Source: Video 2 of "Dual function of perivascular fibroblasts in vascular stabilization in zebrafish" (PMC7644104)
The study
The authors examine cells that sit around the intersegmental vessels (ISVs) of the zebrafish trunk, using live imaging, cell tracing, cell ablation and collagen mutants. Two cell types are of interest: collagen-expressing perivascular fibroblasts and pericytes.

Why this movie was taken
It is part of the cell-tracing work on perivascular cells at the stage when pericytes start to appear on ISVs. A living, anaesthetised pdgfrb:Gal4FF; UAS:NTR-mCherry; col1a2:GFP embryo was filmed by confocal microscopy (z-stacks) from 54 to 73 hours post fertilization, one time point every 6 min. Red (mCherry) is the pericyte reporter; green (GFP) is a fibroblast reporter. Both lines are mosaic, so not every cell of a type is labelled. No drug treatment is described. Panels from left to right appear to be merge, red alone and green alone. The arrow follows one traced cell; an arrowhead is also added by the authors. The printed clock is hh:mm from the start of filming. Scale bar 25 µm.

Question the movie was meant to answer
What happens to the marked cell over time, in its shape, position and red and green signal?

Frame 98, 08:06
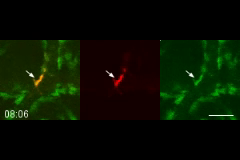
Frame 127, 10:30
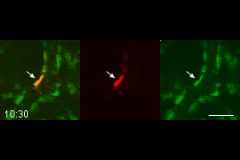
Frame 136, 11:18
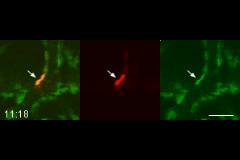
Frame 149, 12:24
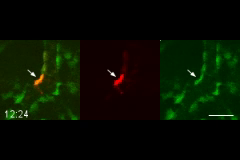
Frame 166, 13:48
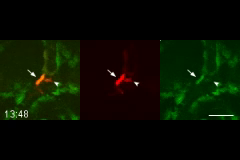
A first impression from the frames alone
A thin arc spans the channel after the fibroblast divides, and later leaves mCherry at the far end: a possible ring around the vessel. Seen: GFP wisps point into the channel from the lower daughter at 06:54; an arc to the opposite cell is complete near 10:18, recurs at 11:54-12:24 and is continuous at 13:48 with some mCherry. Later its middle disappears, while weak mCherry remains at the opposite tail, and at the daughter's base at a similar level (about 16:06-18:54). The opposite cell's body lacks comparable mCherry, which is odd if a cytosolic reporter were its own. Inference: a circumferential process seen in projection would be brightest at the two vessel edges; alternatives are a remnant left on the opposite cell, or a process of an unseen cell.

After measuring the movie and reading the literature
Dividing fibroblast regrows an arm across the vessel
In one zebrafish embryo, after a vessel-hugging fibroblast divides, a thin arm with the daughters' colour signature slowly crosses the vessel to the far wall; the paper already shows and draws such fibroblasts hugging vessels, though not the growth of an arm over time.

What could not be tested comes first. The movie is a projection without a vessel or membrane label, so depth, a closed ring and ownership cannot be proved. Everything below rests on one arc, one division and one embryo.

The channel between two columns of green cells is the intersegmental vessel, as outlined in Fig 4A. On its left wall lie the marked cell, becoming a pericyte, and above it a green fibroblast that divides at about 06:24. A thin structure then crosses the vessel. Against parallel paths in the same channel it stands 5-11 grey levels above controls varying by less than one, and is continuous, in places barely, from f125 to f191. Its edge reaches the far wall about four hours after division. The middle later fades, returning weakly at times, while a patch carrying mCherry stays at the far wall. The first reader's description holds.

Division did not create it. A wisp at this level was present at f54-71, absent while the cell rounded, and back by f81-89, with no dip in neighbouring cells. But it was also absent for the first five hours, and whether the mitotic low is unusual depends on the background: 0 of 115 windows with one, 23% with the other. So loss at mitosis is seen once; a causal link is not shown.

Colour helps with the owner. The far end has a red/green ratio of 0.76, the daughters 0.69 and 0.71, the opposite cell 0.01, the pericyte 1.4 or more. The opposite cell is excluded. The pericyte's transverse process is nearly pure red, so the pericyte is unlikely, though the arc's middle (0.93) may contain some of its signal. Colour cannot tell the lower daughter from the upper; position favours the lower. The late red at the daughter's base is mostly the pericyte's dorsal process, so it does not support a ring.

The best reading is therefore a fibroblast process lying over one face of the vessel. The paper already reports this anatomy: the 'awkward hug' in its text, stills and length measurements in Fig 3, and the drawing in Fig 7. S3 Video has a lasting bridge of unknown owner, but no clear division to compare. What remains is a time course in one cell, which I did not find in the passages and figures read or in six limited searches.

It is an ordinary, nicely timed example of a known shape. Stacks with an endothelial label and several dividing fibroblasts would decide whether arms are regularly lost and remade.

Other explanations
1. Opposite green cell's process: about 5%. Its ratio is 0.01 and the arc began on the other side.
2. Marked pericyte's process, or a blend of its red with opposite-cell green: about 13%. For: it touches the daughter's base, the arc-middle ratio is a little high, and it later sends dorsal and transverse processes. Against: its transverse process is nearly pure red (G 1-12, R 41-101), and the arc is mostly green in mid-channel at f94-149.
3. Upper daughter or an unseen fibroblast at another depth: about 10%. Colour cannot exclude it (0.71 versus 0.69); position favours the lower daughter.
4. Late patch only, a detached remnant on the opposite cell: about 15%. The middle is undetectable at f203, but weak signal returns later and the patch ratio stays near that of the daughters.
5. Noise, drift, compression or bleed-through: about 2%. Parallel paths stay flat, and the bright opposite cell gives no red.

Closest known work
Nearest: PMC7644104 (the source; passages and figures opened). Same cell type, vessel and stage; fibroblast processes wrapping the ISV are reported, measured and drawn. Left as new: only the time course in one cell (wisp, absence at rounding, return, crossing in about 4 h, lasting far end).
- PMC8537713 (review; passages opened): fibroblasts as pericyte precursors; brain mural cells divide while relocating. Nothing found there on fibroblast processes through division.
- PMC3940907 (passages opened): acta2 mural cells; not this behaviour.
- PMC6235400 (search listing only): same lineage, tenocyte processes between muscles.
- PMC6113774, PMC8747514 (search listings only): live-imaged dermal fibroblasts.
Six searches gave no match; a limited search.

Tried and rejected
- Noise, drift, repeated frames: rejected. Focus dip at mitosis: rejected.
- Opposite cell as owner: rejected by ratio; pericyte unlikely; the two daughters not separable.
- Basal mCherry as the near end of a ring: not needed, the pericyte's dorsal process lies there.
- Division as the origin of the arc: weakened, a wisp precedes it.
- Loss at mitosis as a unique low: depends on the background used (0 of 115 or 23% of windows).
- A second division to compare: none clear in S3.

